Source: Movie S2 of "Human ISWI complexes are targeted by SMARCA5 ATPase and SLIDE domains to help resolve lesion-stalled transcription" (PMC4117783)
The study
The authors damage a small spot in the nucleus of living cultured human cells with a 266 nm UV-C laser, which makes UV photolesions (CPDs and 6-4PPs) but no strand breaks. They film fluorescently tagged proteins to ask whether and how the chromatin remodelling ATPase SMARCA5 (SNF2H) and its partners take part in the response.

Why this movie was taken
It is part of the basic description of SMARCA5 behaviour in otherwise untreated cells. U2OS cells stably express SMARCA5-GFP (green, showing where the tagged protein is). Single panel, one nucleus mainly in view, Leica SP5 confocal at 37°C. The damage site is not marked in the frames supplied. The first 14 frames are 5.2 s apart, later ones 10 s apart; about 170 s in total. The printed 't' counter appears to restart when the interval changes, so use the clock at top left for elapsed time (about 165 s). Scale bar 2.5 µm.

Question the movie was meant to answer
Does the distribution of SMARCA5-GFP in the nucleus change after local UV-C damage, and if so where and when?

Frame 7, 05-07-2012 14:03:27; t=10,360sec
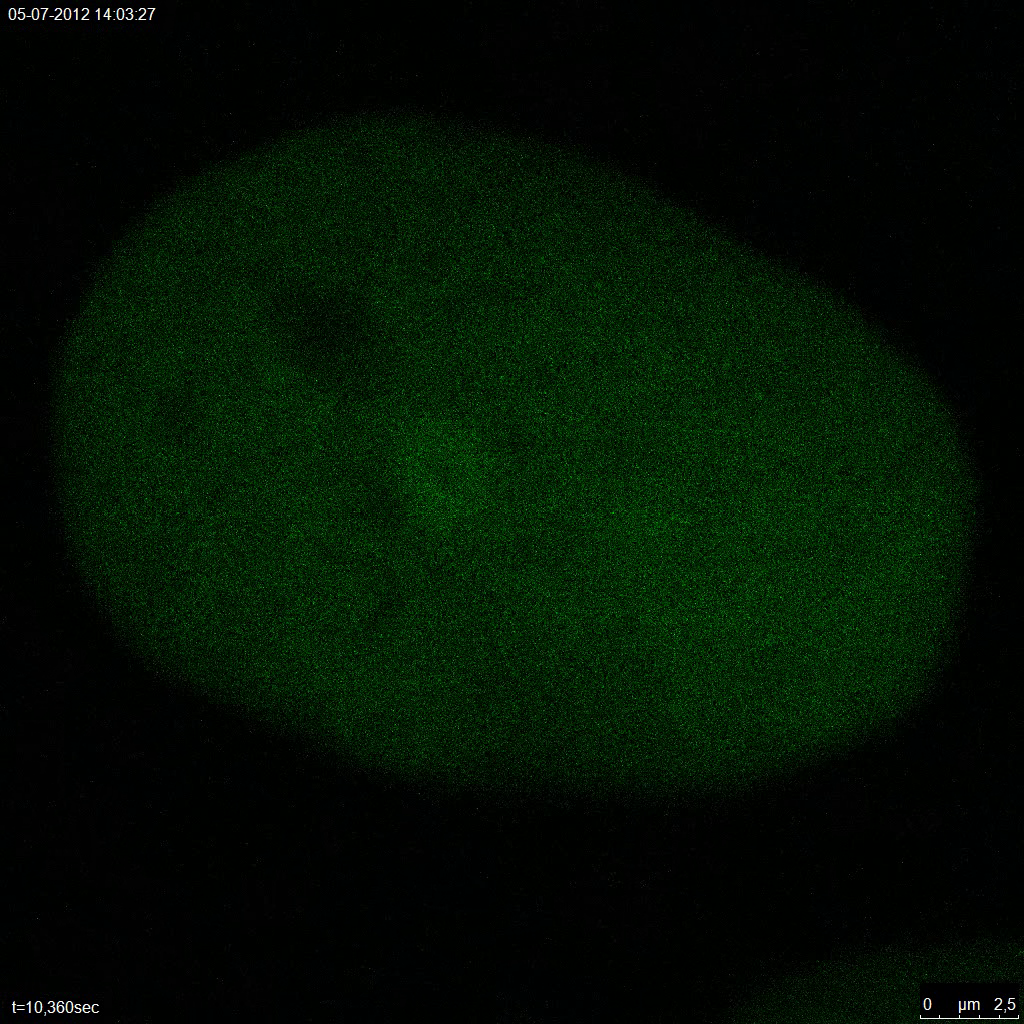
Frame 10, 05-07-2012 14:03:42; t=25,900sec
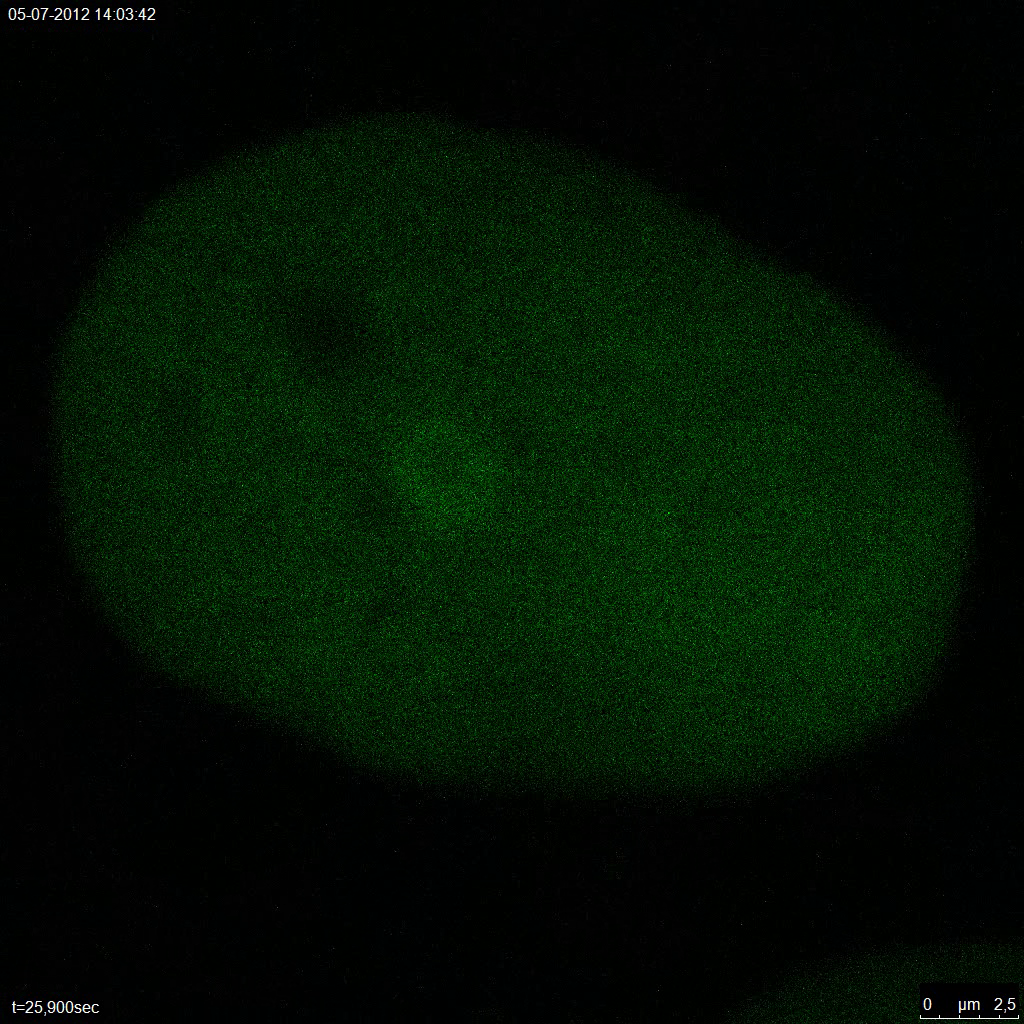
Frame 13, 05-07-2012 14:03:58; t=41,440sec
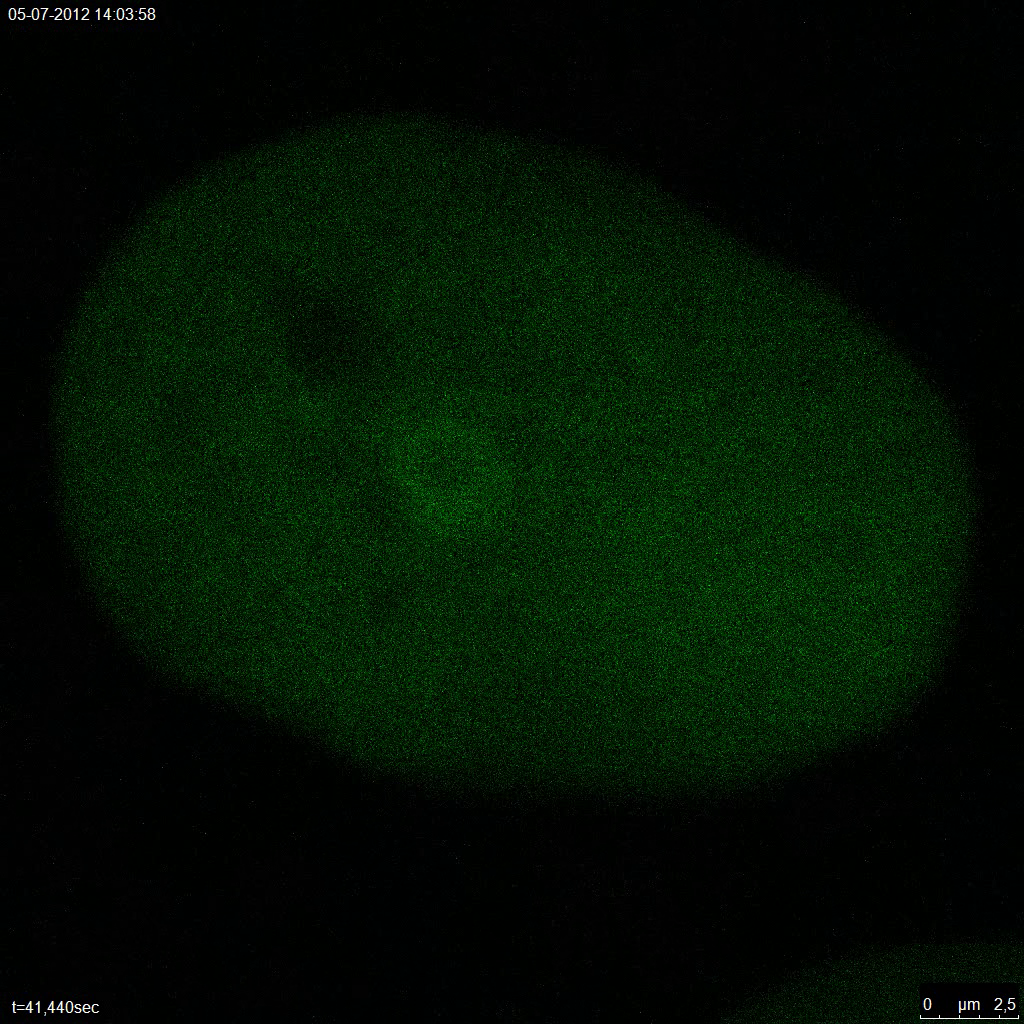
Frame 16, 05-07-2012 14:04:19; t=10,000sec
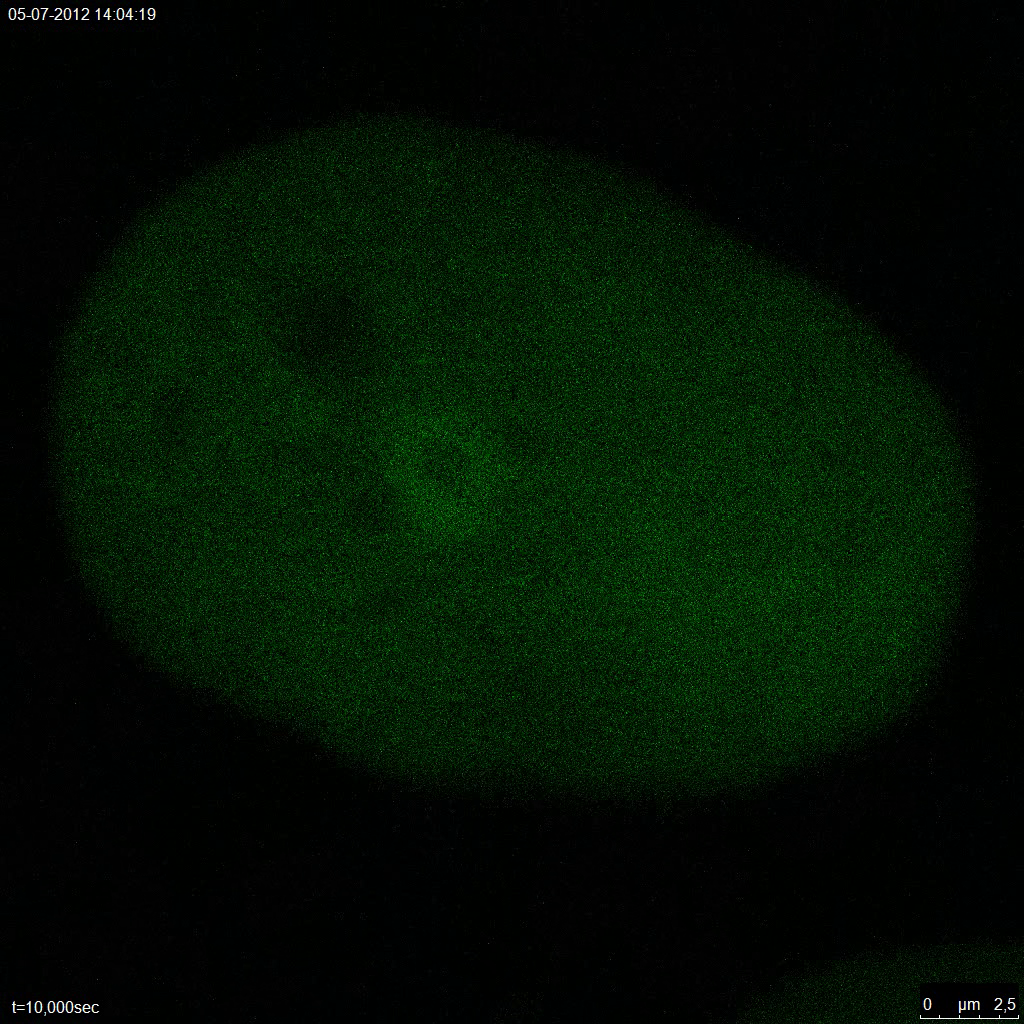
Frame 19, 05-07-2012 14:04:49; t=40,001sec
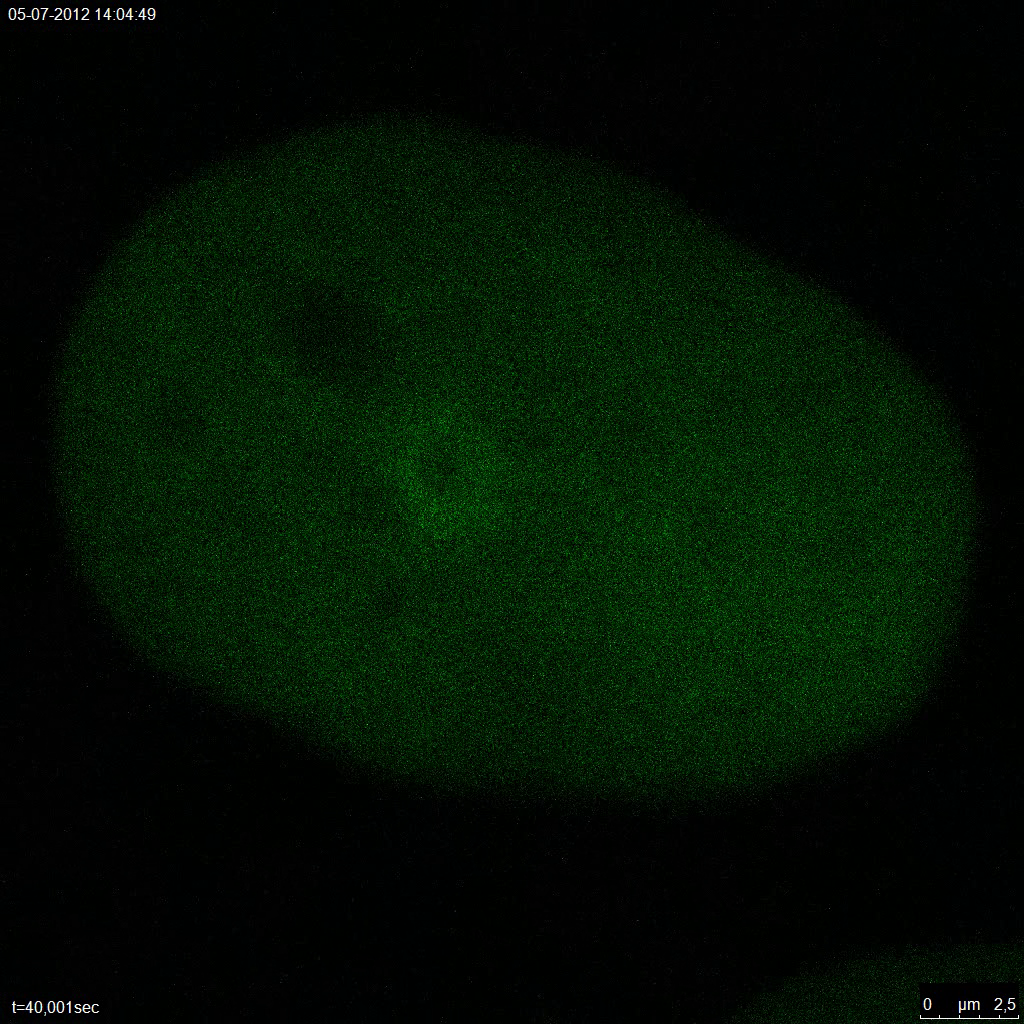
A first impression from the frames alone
SMARCA5 settles around the presumed damage site as a ring, not on its centre. Seen: within seconds SMARCA5-GFP gathers in a patch. A weaker centre is first hinted at in frame 7, is a clear ring by frame 13, and persists to frame 24, with the rim about 45% above baseline and the core near baseline (values from the notes). Established: many repair factors fill a local UV-C spot, and CSB is centre-filled in the companion movie. Inference: SMARCA5 may bind flanking chromatin where nucleosomes or transcription are disturbed, and not the lesions themselves. The densest damage, or the repair factors loaded there, may prevent its stable binding. The ring would then divide the damage site into two functional zones, a repair core and a remodelling flank. Simple GFP bleaching fits poorly because the core rises above baseline first.

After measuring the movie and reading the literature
Remodelling protein rings the UV spot, as published
In the one cell filmed, the chromatin remodeller SMARCA5 first appears across a UV-C damaged spot and within about a minute forms a slowly widening ring with a weak centre, which is what the source paper itself reports.

Untested first: there is one SMARCA5 cell in one focal plane, I found no free-GFP control, no chromatin marker and no centre-versus-dose curve, so the cause of the ring cannot be settled here.

SMARCA5 slides nucleosomes, and this movie asks where it goes when a nuclear spot is hit by UV-C. The first reader saw a patch that became a ring. In this cell that is right. Nothing is there in frames 1-4; a patch appears in frame 5, and a ring is clear by frames 11-14 and stays. The core rises to 1.17-1.20 and relaxes to 1.03-1.10 while the rim climbs to 1.36. None of 300 random places in the nucleus matches the rim-core contrast, and all 8 sectors of the rim are raised. Drift, bleaching and saturation are too small to matter.

The one other movie shows CSB, a transcription-coupled repair factor. The same measurement gives a filled spot, so the method does not create hollows.

The source paper reports this. Its abstract says SMARCA5 moves away from the damage centre; Fig. 2 plots centre and periphery from more than 10 cells, with a two-peaked line scan; the text cites this movie. Most suggested tests were done. A CPD-binding marker fills the centre that SMARCA5 rings. Without the HAND domain SMARCA5 stays central; ATPase-dead protein is lost from the centre. ACF1 starts central, WSTF goes to the rim.

The interpretation is only partly supported. Preference for chromatin around the densest damage is well founded. The hollow varies, though: control centres end near 100% in Fig. 2A, but about 115-130% in Figs 3B, S2A, S3A and S4A. Filter-irradiated cells at 15 minutes show no obvious ring. Transcription and histone inhibitors lower recruitment without explaining the shape. CSB is not needed; blocking by other repair factors remains possible, since the XPC- and UVSSA-deficient images show no clear ring to judge. Two separate zones are not shown, as CSB is also raised 13-20% at the rim's radius. Bleaching is unlikely because the centre brightens first; chromatin unfolding may contribute.

One point goes slightly beyond the paper's wording. Core loss is only 1-10% of rim gain, whatever radius or background is used, and the rim widens outward. The ring is therefore mostly new arrivals in this plane, which is expected of a fast-exchanging protein. The finding is real, already published, and scores low.

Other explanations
1. Laser bleaching or protein damage makes the hollow: about 5%. Against: the core first rises about 18% and falls over tens of seconds; HAND-deleted SMARCA5-GFP stays bright at the centre. Open: no free-GFP control. 2. Annular beam: <2%. Against: CPD-photolyase and CSB fill the centre. 3. Chromatin decondensation or displacement dilutes central binding sites and pushes the front outward: about 25% as a contributor. For: outer edge widens by about 0.4-0.5 um; UV-C unfolds heterochromatin in mouse cells. Against: HAND deletion abolishes the rim. Untested: no chromatin marker. 4. A dose optimum, lower lesion density favouring SMARCA5: not excluded; periphery rises with dose, centre not plotted. 5. Transfer of the same molecules from centre to rim as the main source: about 5%; core loss is 1-10% of rim gain, one plane only. 6. Drift or focus: <2%.

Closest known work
PMC4117783 (opened): nearest and identical, same movie, same ring; also has the CPD marker, CSB comparison, ATPase, SLIDE, SANT and HAND mutants, and a peripheral dose series. Left as new: only the in-plane mass balance and the measured rim widening, n = 1 cell. It cites PARP-dependent SMARCA5 spreading at double-strand breaks (its ref. 29; not opened, not found in search). PMC8065061 (opened in passages): 266 nm UV-C unfolds mouse heterochromatin through DDB2; same kind of laser, no SMARCA5 ring in those passages. PMC4041463 (abstract opening only): NuMA controls SNF2h accumulation at breaks; different lesion.

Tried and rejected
Bleaching, drift, saturation, repeated frames and choice of centre do not make the ring. 0 of 300 random sites reproduce it. The same measure on GFP-CSB gives a filled spot. Annular damage rejected from Fig. S3C. My first mass-balance figure, 2-3%, was too narrow; the range is 1-10%. My earlier use of UVSSA and XPC cells as evidence against blocking was too strong once Fig. S4C was seen. Seven literature searches found no independent report of this UV ring.

